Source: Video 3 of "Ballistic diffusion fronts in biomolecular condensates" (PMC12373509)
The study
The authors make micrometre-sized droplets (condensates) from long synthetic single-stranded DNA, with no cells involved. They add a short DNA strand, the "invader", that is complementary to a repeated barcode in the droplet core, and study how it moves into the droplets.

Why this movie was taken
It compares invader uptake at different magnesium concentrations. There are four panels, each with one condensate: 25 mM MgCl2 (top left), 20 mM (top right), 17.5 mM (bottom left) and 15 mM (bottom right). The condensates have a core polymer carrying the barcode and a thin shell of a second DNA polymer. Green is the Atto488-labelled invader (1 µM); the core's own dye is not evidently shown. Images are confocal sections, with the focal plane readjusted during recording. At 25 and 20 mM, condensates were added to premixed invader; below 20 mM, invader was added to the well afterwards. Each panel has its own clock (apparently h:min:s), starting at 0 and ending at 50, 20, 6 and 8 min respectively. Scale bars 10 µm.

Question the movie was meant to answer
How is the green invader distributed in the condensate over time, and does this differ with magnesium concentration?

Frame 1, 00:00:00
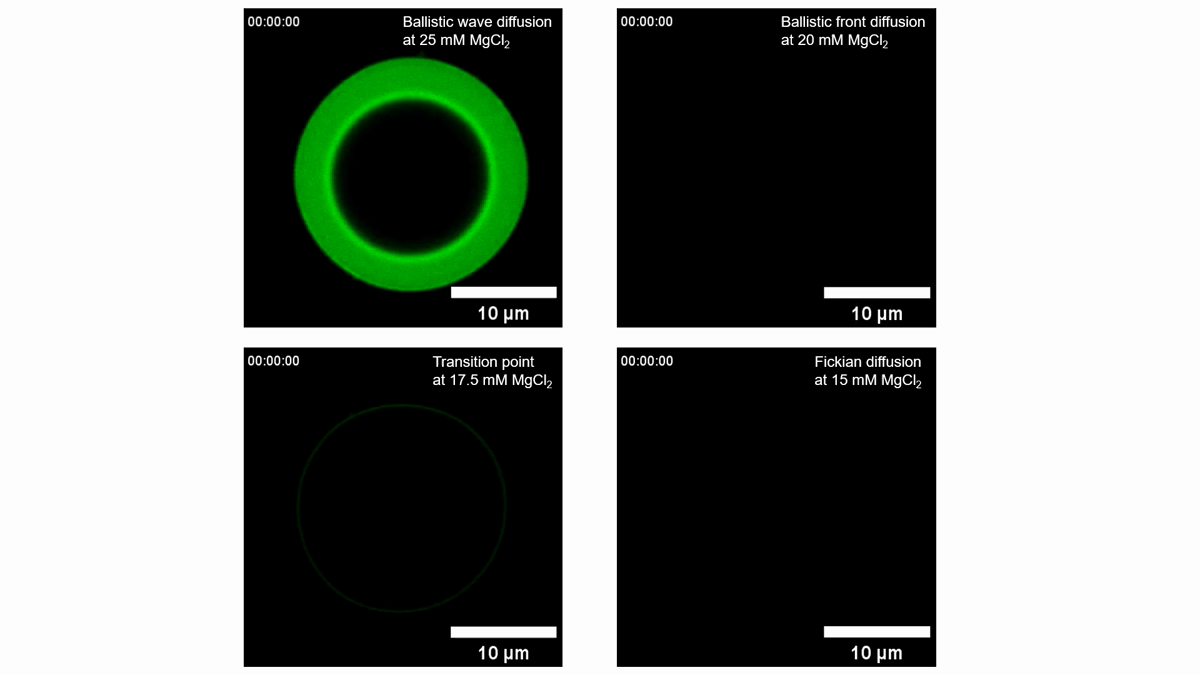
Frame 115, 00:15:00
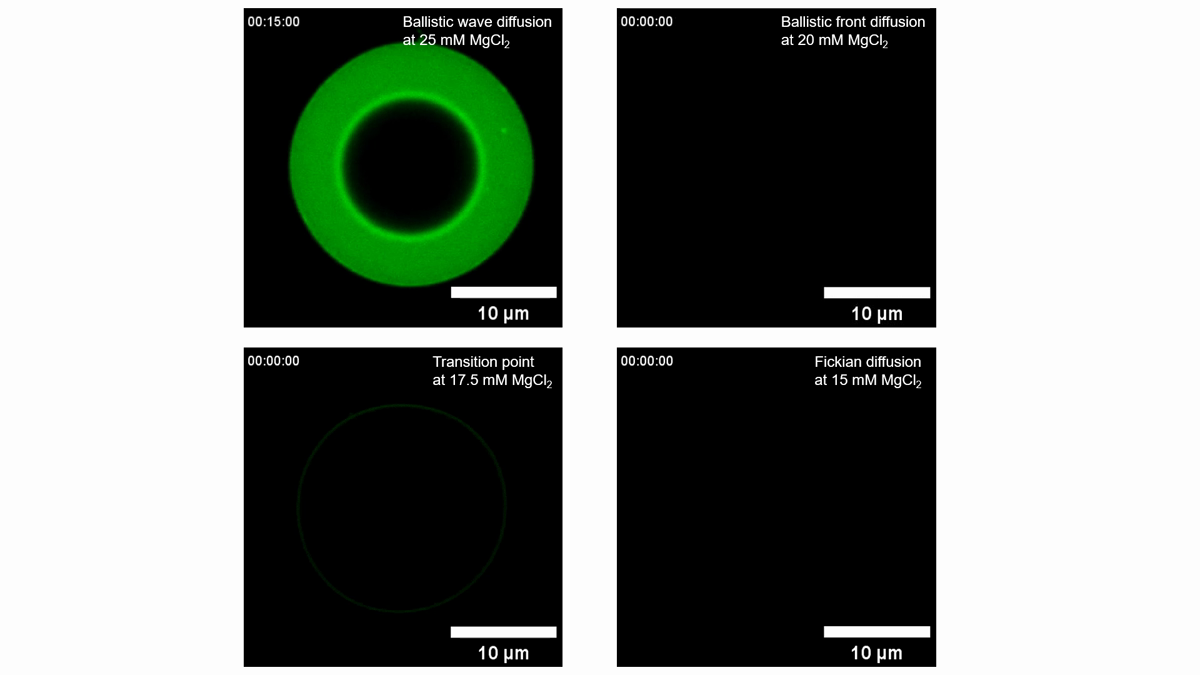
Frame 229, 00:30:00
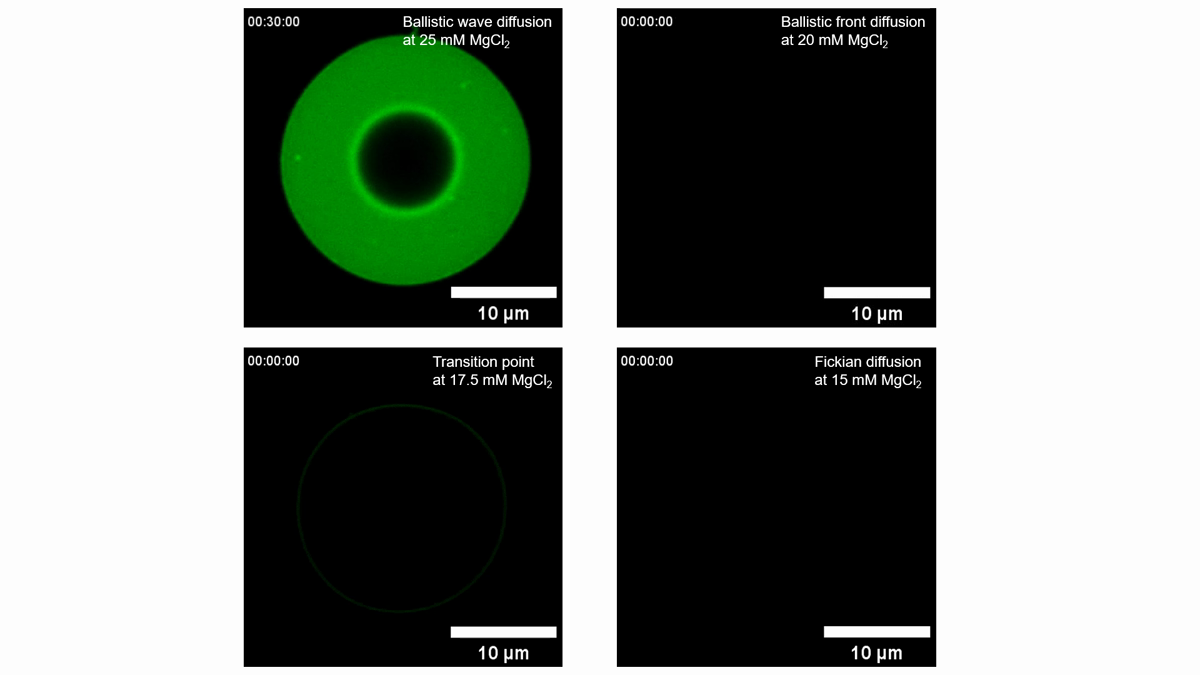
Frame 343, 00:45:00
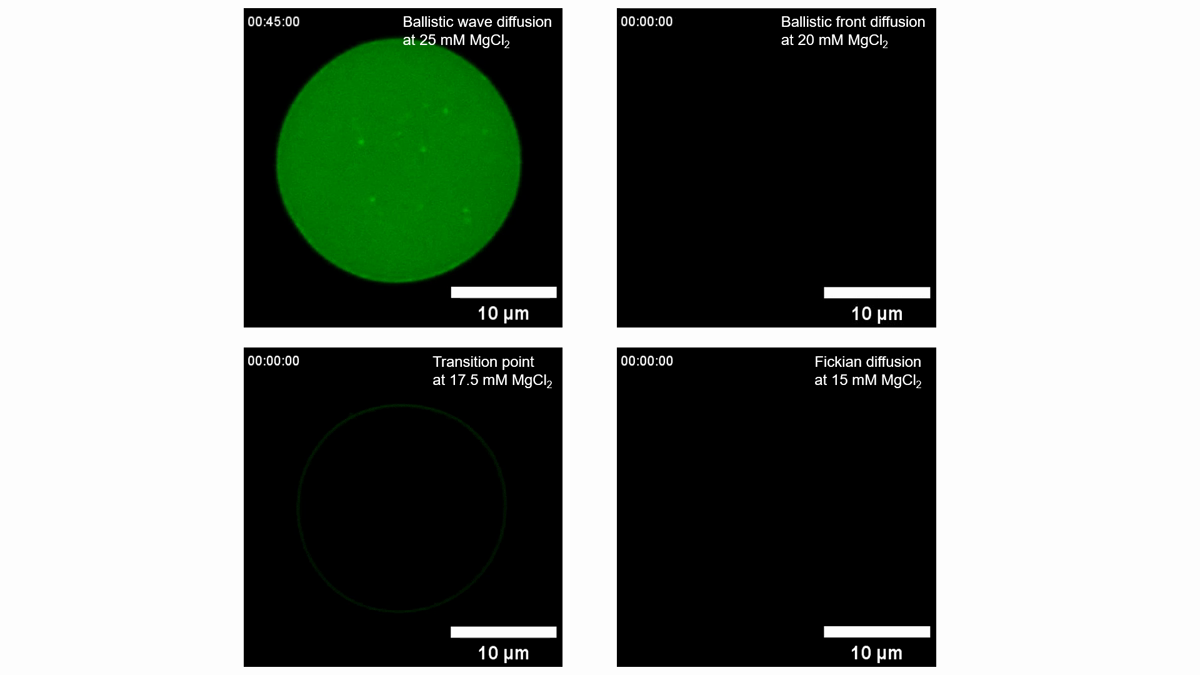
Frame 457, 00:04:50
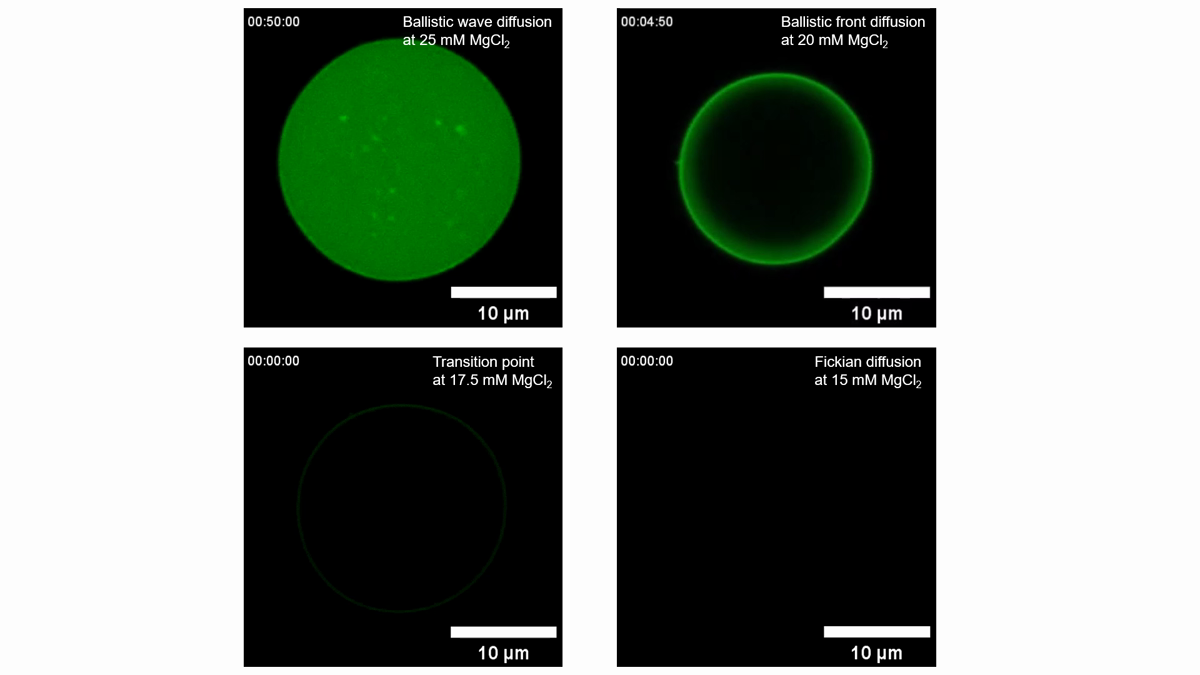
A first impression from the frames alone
The invader peak does not behave like a simple lag between capture and network swelling. Seen: invader is most concentrated in a band roughly 1 µm wide (eye estimate) beside the empty core. The band looks similar in width from clock 0 to 40:30, although the front speed rises from about 0.06 to 0.4 µm/min (earlier notes). The excess that converges at the centre is gone within about a minute. Inference: if freshly hybridized network simply took a fixed time to swell, peak width would equal speed times relaxation time. A 1 µm band at 0.06-0.1 µm/min implies 10 min or more, which conflicts with loss in about a minute, and the band should widen as the front accelerates. This weakens the slow-swelling explanation in my earlier summary. The peak may instead depend on the core: a dense, unswollen core could mechanically hold back swelling of the layer attached to it, and release it when the core vanishes. Loss of the central excess through refocusing is the main rival explanation.

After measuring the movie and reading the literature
DNA front keeps its shape while speeding up
In 3 of 3 DNA droplets measured, the bright rim of invading DNA keeps nearly the same shape while its speed rises two- to ten-fold, which the source paper largely shows and explains; only 1 of the 3 has a rim brightness too steady for one fixed swelling delay, and the cause was not tested.

These droplets are arrested networks of long single-stranded DNA. A short complementary strand enters, binds, and makes the invaded region swell and soften. At 25 mM magnesium the bound strand is brightest beside the empty core. The first reader noted that this band keeps its width as the front accelerates, that its excess vanishes quickly at closure, and concluded that a simple delay between binding and swelling is disfavoured, with core restraint as an alternative.

Restraint could not be tested: there is no z-stack, no stress measurement, and no polymer label in this droplet.

The pixels partly agree. The band is 0.60 µm wide at the start, 0.65 at 25 min and 0.95 at 40 min, while the front goes from about 0.05 to 0.63 µm/min. The excess stays at 24-36% of the plateau, and the central excess falls from 26% to 2% in 0.8 min. Specks of 0.44 µm show that early widths are near the resolution. Video 2 behaves alike over a four-fold speed change and Video 1 over a two-fold one: 3 of 3 measured droplets.

The inference is weaker than it looked. It set an early speed against a late event; at closure, width divided by speed is 1-1.5 min, the same order as the loss. The authors' binding-and-swelling equations, solved in a sphere, gave an almost constant width (0.70 to 0.88 µm) with one fixed swelling rate, though over only a 1.6-fold speed change. Refocusing is unlikely to explain the loss: specks remain, and in Video 2 labelled polymer thins at the centre as the excess goes.

Some measurements go against a constant lag. When I slowed the model front early with an added surface barrier, width doubled and height rose about five-fold or more, against 1.6-fold and at most 1.5-fold observed. Central overshoot is lower and its decay faster than modelled. But the height mismatch concerns 1 of 3 droplets, and that one has a focal plane adjusted between images and perhaps an off-centre section. Its core volume shrinks almost linearly in time, so invader supply and geometry may set the acceleration.

The paper already reports the stable profile (Fig. 1f, Extended Data Fig. 2), late acceleration (Fig. 1d, Supplementary Fig. 3), slow relaxation (Fig. 4a-c) and labelled polymer (Fig. 2c). Its speed-width proportionality (Fig. 4l) compares concentrations. Acceleration of meeting fronts is classical (PMC5312762); elastic core coupling is known in gels (PMC8774790). The deciding test is z-stacks of both labels through closure.

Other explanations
(a) Dense core mechanically holds back the attached layer and releases it on vanishing: about 15%; untested. For: height nearly independent of speed in the 25 mM droplet; in Video 2 labelled polymer is already at 0.37-0.42 of core at the green peak, with an unchanged 0.35-0.39 µm tail for most of the movie. Against: these lengths are below or near the 0.44 µm specks; early thinning at the peak does not itself favour restraint; Videos 1 and 2 do not need it, since the model's changes are of similar size there.
(b) Refocusing removes the central excess: under 5%. Specks persist and, in Video 2, polymer thins concurrently. Focus jumps may still affect height.
(c) Section off the core's centre exaggerates late speed and widens the leading edge (20-80% width 0.6 to 1.8 µm): about 25% that it matters much. Off-plane fits were poorer in the main panel (rms 0.18 vs 0.046) but almost as good as a power law in Video 2 (0.040 vs 0.033) and Video 1 (0.027 vs 0.024), with implausible parameters in the main panel and Video 2. Not excluded without z-stacks.
(d) Optics set the early width: likely contributes (specks 0.44 µm). It would also dim a narrow early peak, which is not seen.
(e) Uptake limited by supply: r^3 linear fits the 25 mM panel, so much of its acceleration may be geometry; Videos 1 and 2 fit r^2 better.

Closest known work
Nearest: PMC12373509 (source, opened): same stable peak, late acceleration, slow-relaxation model and labelled polymer; differs in giving v proportional to W between concentrations, not within a droplet. What is left as new is only the within-droplet comparison of height and width with speed, and its mismatch with one constant rate in one droplet.
PMC5312762 (Peterlin 1977, passages opened): type II diffusion, sharp steady front between glassy core and swollen gel, acceleration when fronts meet at the end; mentions an earlier stress-divergence term at the swollen/unswollen boundary. No binding, no excess peak.
PMC8774790 (polyelectrolyte microgels, passages opened): collapsed core/swollen shell with sharp boundary, strained network at the core boundary, faster volume increase once the core is small. Elastic core-shell coupling is thus known, but in cross-linked gels losing a drug.
PMC7558656 (review, phase coexistence in polyelectrolyte gels; not opened). PMC6318656 (DNA-responsive hydrogel swelling; not opened).

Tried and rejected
Off-centre section with constant true speed: parameters implausible and fit poorer in the main panel, but nearly equal to a power law in Videos 1 and 2, so not rejected there. Shrinking core limited by diffusion through the shell: rms 0.32 µm, poor. Fixed-lag kinematic shells: height rises too much. Refocusing as cause of central loss: rejected by specks and the polymer channel. Automatic Video 1 tracking after 32 min was spoiled by the drawn red line and is not used. Total-green uptake estimate is unreliable (flat after 25 min although the core still shrinks), perhaps bleaching or focus.

